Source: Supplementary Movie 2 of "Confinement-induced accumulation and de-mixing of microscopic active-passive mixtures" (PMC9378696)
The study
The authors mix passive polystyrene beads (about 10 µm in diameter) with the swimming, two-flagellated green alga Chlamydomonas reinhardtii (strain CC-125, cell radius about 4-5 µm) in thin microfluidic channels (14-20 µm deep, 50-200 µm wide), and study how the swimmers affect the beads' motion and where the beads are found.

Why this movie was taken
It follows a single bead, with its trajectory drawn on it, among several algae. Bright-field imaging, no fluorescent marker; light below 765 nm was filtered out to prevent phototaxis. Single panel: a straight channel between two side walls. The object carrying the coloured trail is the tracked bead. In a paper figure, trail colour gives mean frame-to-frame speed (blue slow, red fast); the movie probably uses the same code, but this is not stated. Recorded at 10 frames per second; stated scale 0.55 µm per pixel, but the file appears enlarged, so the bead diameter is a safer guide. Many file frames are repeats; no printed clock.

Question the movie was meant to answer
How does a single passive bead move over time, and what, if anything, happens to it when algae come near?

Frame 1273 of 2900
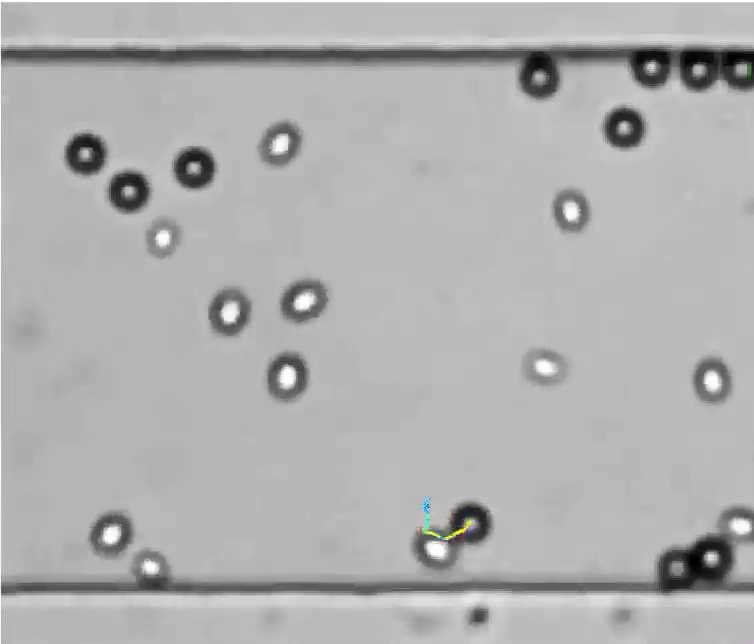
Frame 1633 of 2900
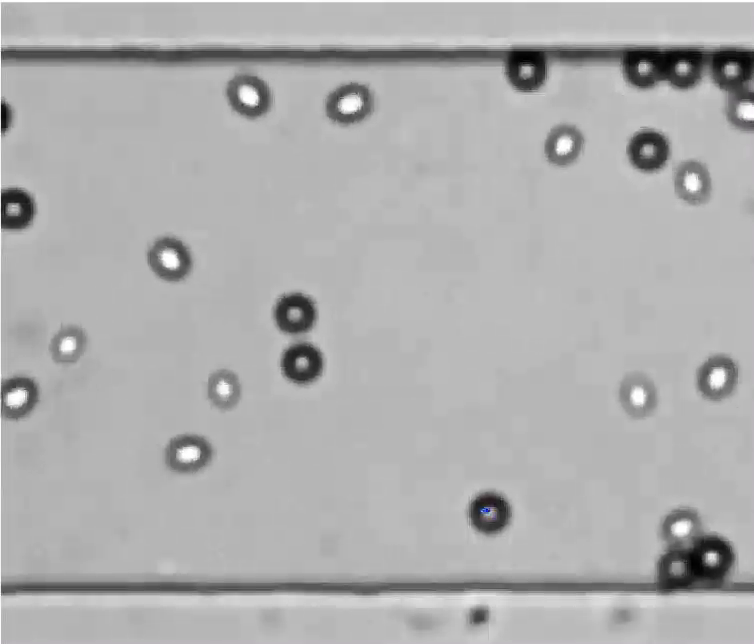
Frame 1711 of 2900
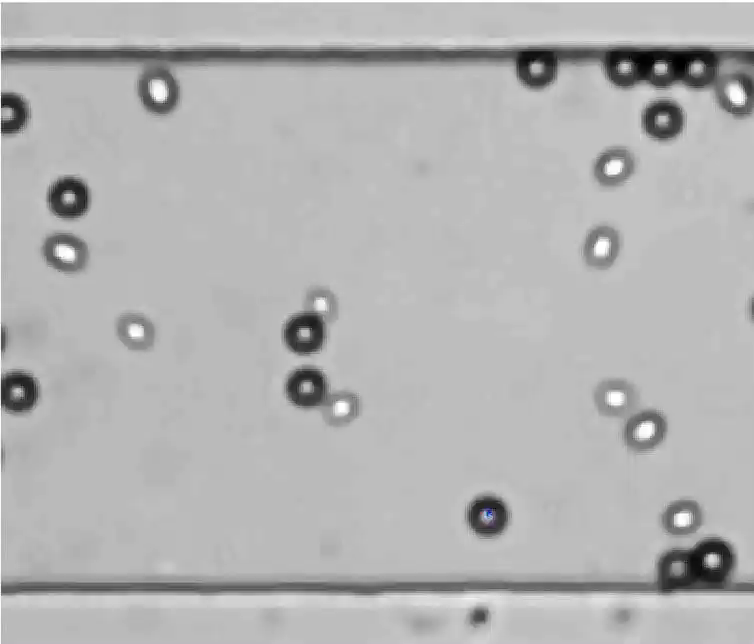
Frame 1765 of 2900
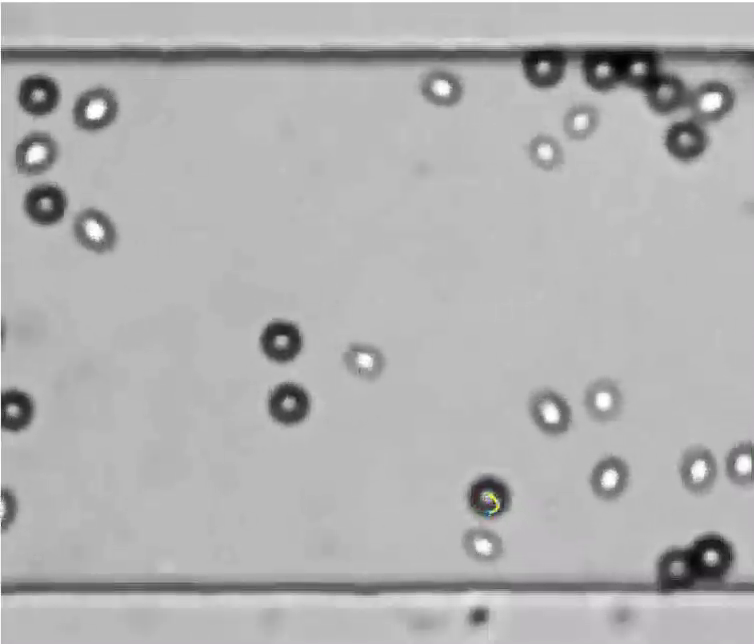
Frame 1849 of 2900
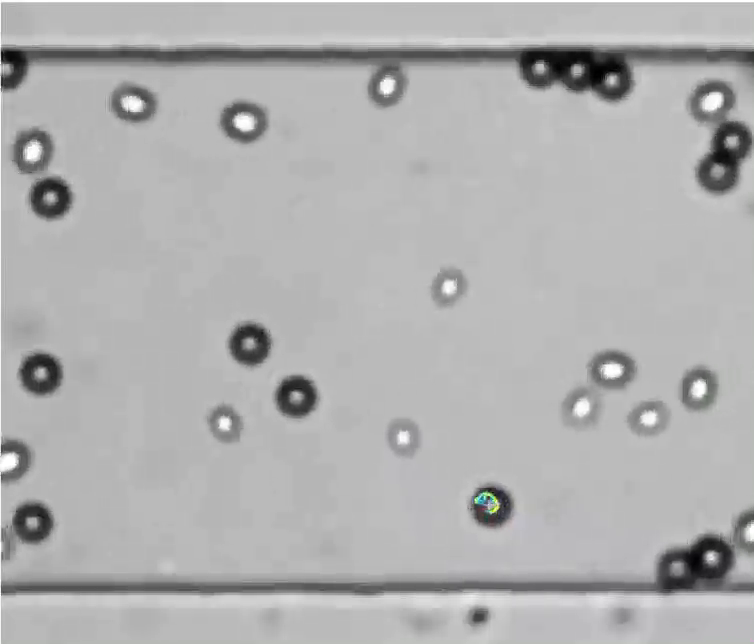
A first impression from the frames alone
A faint alga hovers in the open channel and creeps like a passive tracer instead of swimming. In about ten sampled frames from 1822 to 2402, one faint alga appears within about half a bead diameter of the same interior spot, touching neither a side wall nor a bead. It then seems to creep several bead diameters along the channel by 2816. Similar plateaus of a faint cell at about the same height appear at 663-853 and 1063-1325, and these may be the same cell; identity between samples is inferred. A free swimmer should cross the view in seconds. Flagellar adhesion in Chlamydomonas is known to be promoted by blue light, and light below 765 nm was removed, so ordinary light-induced sticking is not an obvious explanation. The cell may be immotile, squeezed between floor and roof, or held there while beating. If immotile, it is a built-in cell-sized tracer; if beating, it is a permanent stirrer near the tracked bead. The notes mention only one such wobbling cell, briefly.

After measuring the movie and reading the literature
One non-swimming alga is jostled like a bead
In this movie one pale algal cell does not visibly swim, and is knocked about by its swimming neighbours much as the plastic beads are.

What could not be tested comes first: flagella are not visible at this magnification and rate, so "non-motile" is an inference, and it concerns one cell in one movie.

The first reader asked whether a pale alga seen repeatedly at one spot is a single cell, and whether it swims. From frame 1686 to 2891 it is one cell, located automatically in 242 of 242 kept frames. From 1536 to 1696 it can be followed by eye while other algae push it around. Before that a track runs back to frame 1 with short gaps, and a second pale alga comes close near 481, so its earlier identity is likely but not certain. The refuting case, different swimmers passing by chance, fails for most of the claimed interval.

It moves like a passive object. Its typical step is 0.6 um, against 6 um for other algae. Steps are about 1 um when another alga is within 13 um and under 0.3 um beyond 25 um; 14 bead tracks in the same movie fall from 1.06 to 0.2-0.3 um. Its creep, 0.081 um per frame along the channel, equals the beads' drift, 0.076 +/- 0.016. It is not permanently held: it travelled 47 um net and made a wide loop when pushed.

Several numbers lean the other way. When most alone its median step is 0.29 um against 0.20 for beads, from 23 steps. Its larger steps at intermediate distances exceed the beads' by about half. Its effective diffusion is 1.5 times the bead average, though single beads span 0.9-11.2 um2/s, and its steps are more persistent, 0.39 against 0.23. Mid-channel crowding could explain this; weak thrust could too. Two darker algae also lingered with small steps, and one of them later moved off, so small steps alone do not prove immotility.

I therefore favour an ordinary non-motile cell acting as an accidental tracer, at about 80%; a weakly beating live cell is the main rival. No such cell was found in Movie 3 (0 of 1 testable).

The paper's text, read in full, does not mention it; Fig. 1 does not show it; Figs 2-4 were not opened as images. Its main result, swimmers kicking nearby beads, predicts the behaviour, and earlier work already raises effects on non-motile plankton. Non-motile individuals in a centrifuged culture are ordinary (established knowledge). What is left is a small, expected, single-cell comparison.

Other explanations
1. Different swimmers coinciding at sampled times: ruled out for 1686-2891 by 242 of 242 located frames and for 1536-1696 by eye. A swap with another pale alga before 1536 remains possible. ~2% for the main finding.
2. Fixed to floor or roof: against it, 47 um net travel and displacement on contact. Brief sticking not excluded. <3%.
3. Alive and weakly beating, or squeezed: predicts excess motion when alone. Medians at 20-35 um match the beads, but the >35 um median, the 95th percentiles and the persistence lean towards this rival. Against it: confined live cells travel or wobble (PMC11140416, PMC8758135), and an 8 x 9 um cell fits loosely in a 14-20 um channel. ~12%.
4. Debris or out-of-focus bead: bright-cored ellipse like the other algae; beads are darker and rounder. ~3%.

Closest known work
PMC9378696 (source, opened, text read in full): 10 um beads jump when algae come near. Same kick; here the kicked object is an alga.
PMC4992151 (opened, keyword passages only): C. reinhardtii entrain microparticles; its abstract already names possible effects on non-motile planktonic species. Nearest idea; no non-motile alga found in the passages seen.
PMC8758135 and PMC11140416 (opened, keyword passages): slow, wobbling or synchronous live cells under confinement; these move by themselves.
PMC9535858 (abstract only): motile bacteria help disperse non-motile bacteria.
LEFT AS NEW: only a side-by-side measure of one alga and beads in the same movie.

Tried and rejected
Nearest-neighbour tracking failed on contacts: it lost the cell at 1596-1681 and attached to other algae at 1546-1591; replaced by eye from consecutive frames for identity, but the few wrong points stay in the statistics. An earlier claim that the largest steps match the beads' is withdrawn: cell tracking was gated at ~15 px, so larger steps come only from hand-placed points or gaps. A keyword search of the source returned 'no match' even for 'Methods'; discarded and the text read by offset. Two other darker lingering algae near the right edge (1466-1661, median step 0.61 um; 2141-2531, 0.55 um) are unresolved: the later one approaches and passes the faint cell at 2461-2551, so low step size alone does not prove a cell immotile. Slow tracks with ring contrast near -150 are bead centres.

